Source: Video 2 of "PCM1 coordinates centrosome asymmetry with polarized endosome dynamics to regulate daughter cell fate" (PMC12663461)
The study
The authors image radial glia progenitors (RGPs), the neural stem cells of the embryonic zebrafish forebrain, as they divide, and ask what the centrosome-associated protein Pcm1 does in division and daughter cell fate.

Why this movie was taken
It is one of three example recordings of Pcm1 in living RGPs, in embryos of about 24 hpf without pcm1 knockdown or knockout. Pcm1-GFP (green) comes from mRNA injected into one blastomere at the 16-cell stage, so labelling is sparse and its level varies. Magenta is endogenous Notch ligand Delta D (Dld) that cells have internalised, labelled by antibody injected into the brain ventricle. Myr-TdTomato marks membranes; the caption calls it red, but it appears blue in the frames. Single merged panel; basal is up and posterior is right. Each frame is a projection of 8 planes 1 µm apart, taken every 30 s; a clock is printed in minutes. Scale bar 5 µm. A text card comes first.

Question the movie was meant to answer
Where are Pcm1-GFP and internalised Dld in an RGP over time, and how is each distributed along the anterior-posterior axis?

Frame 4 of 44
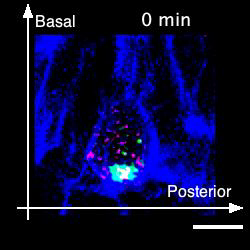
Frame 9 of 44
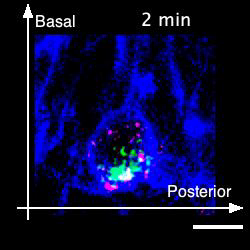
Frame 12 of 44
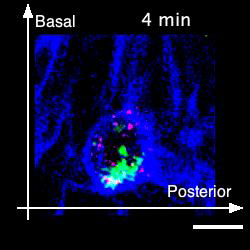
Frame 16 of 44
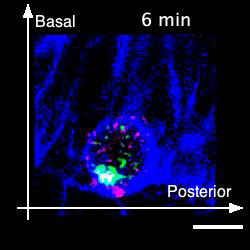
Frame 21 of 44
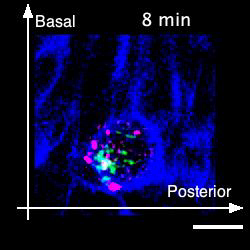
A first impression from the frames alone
A posterior Pcm1 lobe appears and then disperses, so early asymmetry may arise by selective loss at one pole. Frames show: an arm or lobe near the same posterior site in frames 8-10, again clearly detached in frame 15, reduced to specks in frame 16 and absent in frame 18, while the anterior mass stays compact. Known: two centrosomes separate before the spindle forms, and satellites usually disperse in mitosis. Inference: the lobe may be the second centrosome's satellites, and the two poles may release or retain satellites differently. Asymmetry would then begin by one-sided dispersal, not by moving all Pcm1 to one pole.

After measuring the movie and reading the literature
A brief second Pcm1 patch before cell division
In the one cell shown, a dividing zebrafish brain stem cell, a second patch of the centrosome-linked protein Pcm1 appears twice on the posterior side and is gone about five minutes before the cell pinches in two, but the movie cannot tell whether the patch breaks up, joins the main mass or leaves the imaged planes.

The decisive tests cannot be run: no centrosome is labelled in this cell, the patch was not photoconverted, and only projections are available. What follows concerns one cell; 0 of 2 other Pcm1-GFP movies repeat it.

Seen. As the progenitor rounds up, Pcm1-GFP sits in one apical mass. From frame 8 green material extends posteriorly, ring-like in frame 10; in frame 15 a separate patch lies about 3 um from the main mass. It is down to specks at frame 16 and at background by frame 17 at any threshold, well before elongation (frames 23-25) and furrowing (26-27). It comes in two episodes: 3,413 at frame 14, 22,440 at 15, 585 at 16. These jumps far exceed the normal change in the whole-cell total, 0.71-1.45-fold per step.

Against the first description, the anterior mass does not stay intact. Signal outside the patch falls 26% from frame 15 to 17, recovers, halves by frame 22 as the mass fragments, and recovers at division. Loss is unequal at most.

Untested. The likeliest source is material around the second, separating centrosome, because it lies opposite a mass that itself moves anteriorly. Yet a similar patch sits mid-cell. Its fate is open. Frames 10-12 look like merging and frames 15-17 like dispersal, but both balances fall within ordinary fluctuation and the green channel is clipped. Leaving the imaged planes was tested: the outline does not change at frames 14-16 and the lobe follows the mid-cell patch only weakly (correlation 0.28). That argues against the idea without excluding it.

Video 1 counts against one-pole loss as a rule: its Pcm1 mass crosses the cell during division, posterior fraction 0.04 to 0.95, with only specks opposite it earlier. Video 3 has no mass to compare.

The paper shows fixed metaphase inequality in 71 cells, telophase outcomes in 27, and interphase patterns in 49, but no early time course; its montage of this cell starts after the patch has gone. Mitotic loss of satellites is known. A protein present on both centrioles and then mainly on one, with transfer tested, is known for Centrobin in fly neuroblasts. What is left is a single-cell transient.

Verdict: real pixels, cause unknown. Inequality starting by unequal loss gets 12%. Centrin and Cep83 co-labelling from prophase, full-depth fast stacks and photoconversion would settle it.

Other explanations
1. Merging into the main mass, about 20%. For: f10-12 total level while the rest gains most of what the posterior side loses; Video 1 shows that nearly all Pcm1 can cross the cell, posterior fraction 0.04 at f4 to 0.95 at f34, 1 of 1 cell with a clear mass there. Against: the f10-12 balance lies within ordinary fluctuation; at f15-17 the rest falls too.

2. Leaving the 8-plane slab, or fast motion, about 20%. For: 38-fold fall in 30 s; at f14-16 the mid-cell patch also rises and falls (19,408 / 30,902 / 11,915); Methods describe embryo movement. Against: tested in a check. Outline radius 26.0 / 25.5 / 26.0 px over f14-16, frame shifts at most 0.6 px, outline correlation 0.91-0.92, no sign of a jump; and over f7-19 changes in the lobe and mid-cell patch correlate only 0.28 (n=12), lobe and main mass -0.23. Not excluded, because a projected outline is a poor test of z movement.

3. Transient cluster or endosome-linked Pcm1 not at a pole, or an overexpression effect, about 15%. For: mRNA expression with puncta size varying with level; the mid-cell patch; peripheral puncta in Video 3; fixed interphase cells often show dispersed Pcm1, 37 of 49. Against: position opposite the main mass and early mitotic timing.

Noise, bleaching and repeated frames are rejected.

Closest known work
Nearest: PMC12663461 (source, opened). Same cells and reporter; unequal Pcm1 at the two metaphase centrosomes. Lacks an early time course.
PMC7433902 (opened): in fly neuroblasts Centrobin is seen on both centrioles of the apical centrosome in prophase and prometaphase, then mainly on one from metaphase; bleaching tests pointed to transfer rather than new recruitment. Same logic, both then one, with transfer tested; differs in protein, organism and in being between two centrioles of one centrosome.
PMC8650133 (review, opened): satellites disappear in mitosis and re-form, PCM1 amount unchanged, kinases including DYRK3. Passages read say nothing about unequal loss between poles.
PMC8933627 (opened): more Rab11 endosome area at the mother than daughter centriole, pre-abscission; later stage, different protein.
PMC13475681 (abstract only): unequal recycling-endosome inheritance by centrosome age.
Left as new: only a live, two-episode posterior Pcm1 patch in 1 cell. No report of one-pole satellite loss in searches 25, 26, 30-32, 36.

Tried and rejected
Wider posterior window (x 132-160) caught the edge of the main mass in frames 4-7; replaced by x 137-160. Automatic midline in Video 1 failed (index always about 1); replaced by a midline read from the image, which clearly registers the anterior-to-posterior crossing and so is the positive control. Co-variation of lobe and mid-cell patch as evidence for a focus change: it holds for f14-16 but the correlation over f7-19 is only 0.28, so weakened. Mass balance as evidence for merging or dispersal: downgraded after a check. Outline radius is invalid from frame 24, when the cell divides, and was not used there. Blue in the lobe was not used as membrane evidence because the cortex is saturated. A neighbouring cell as source is unlikely, but the outline is thick there.

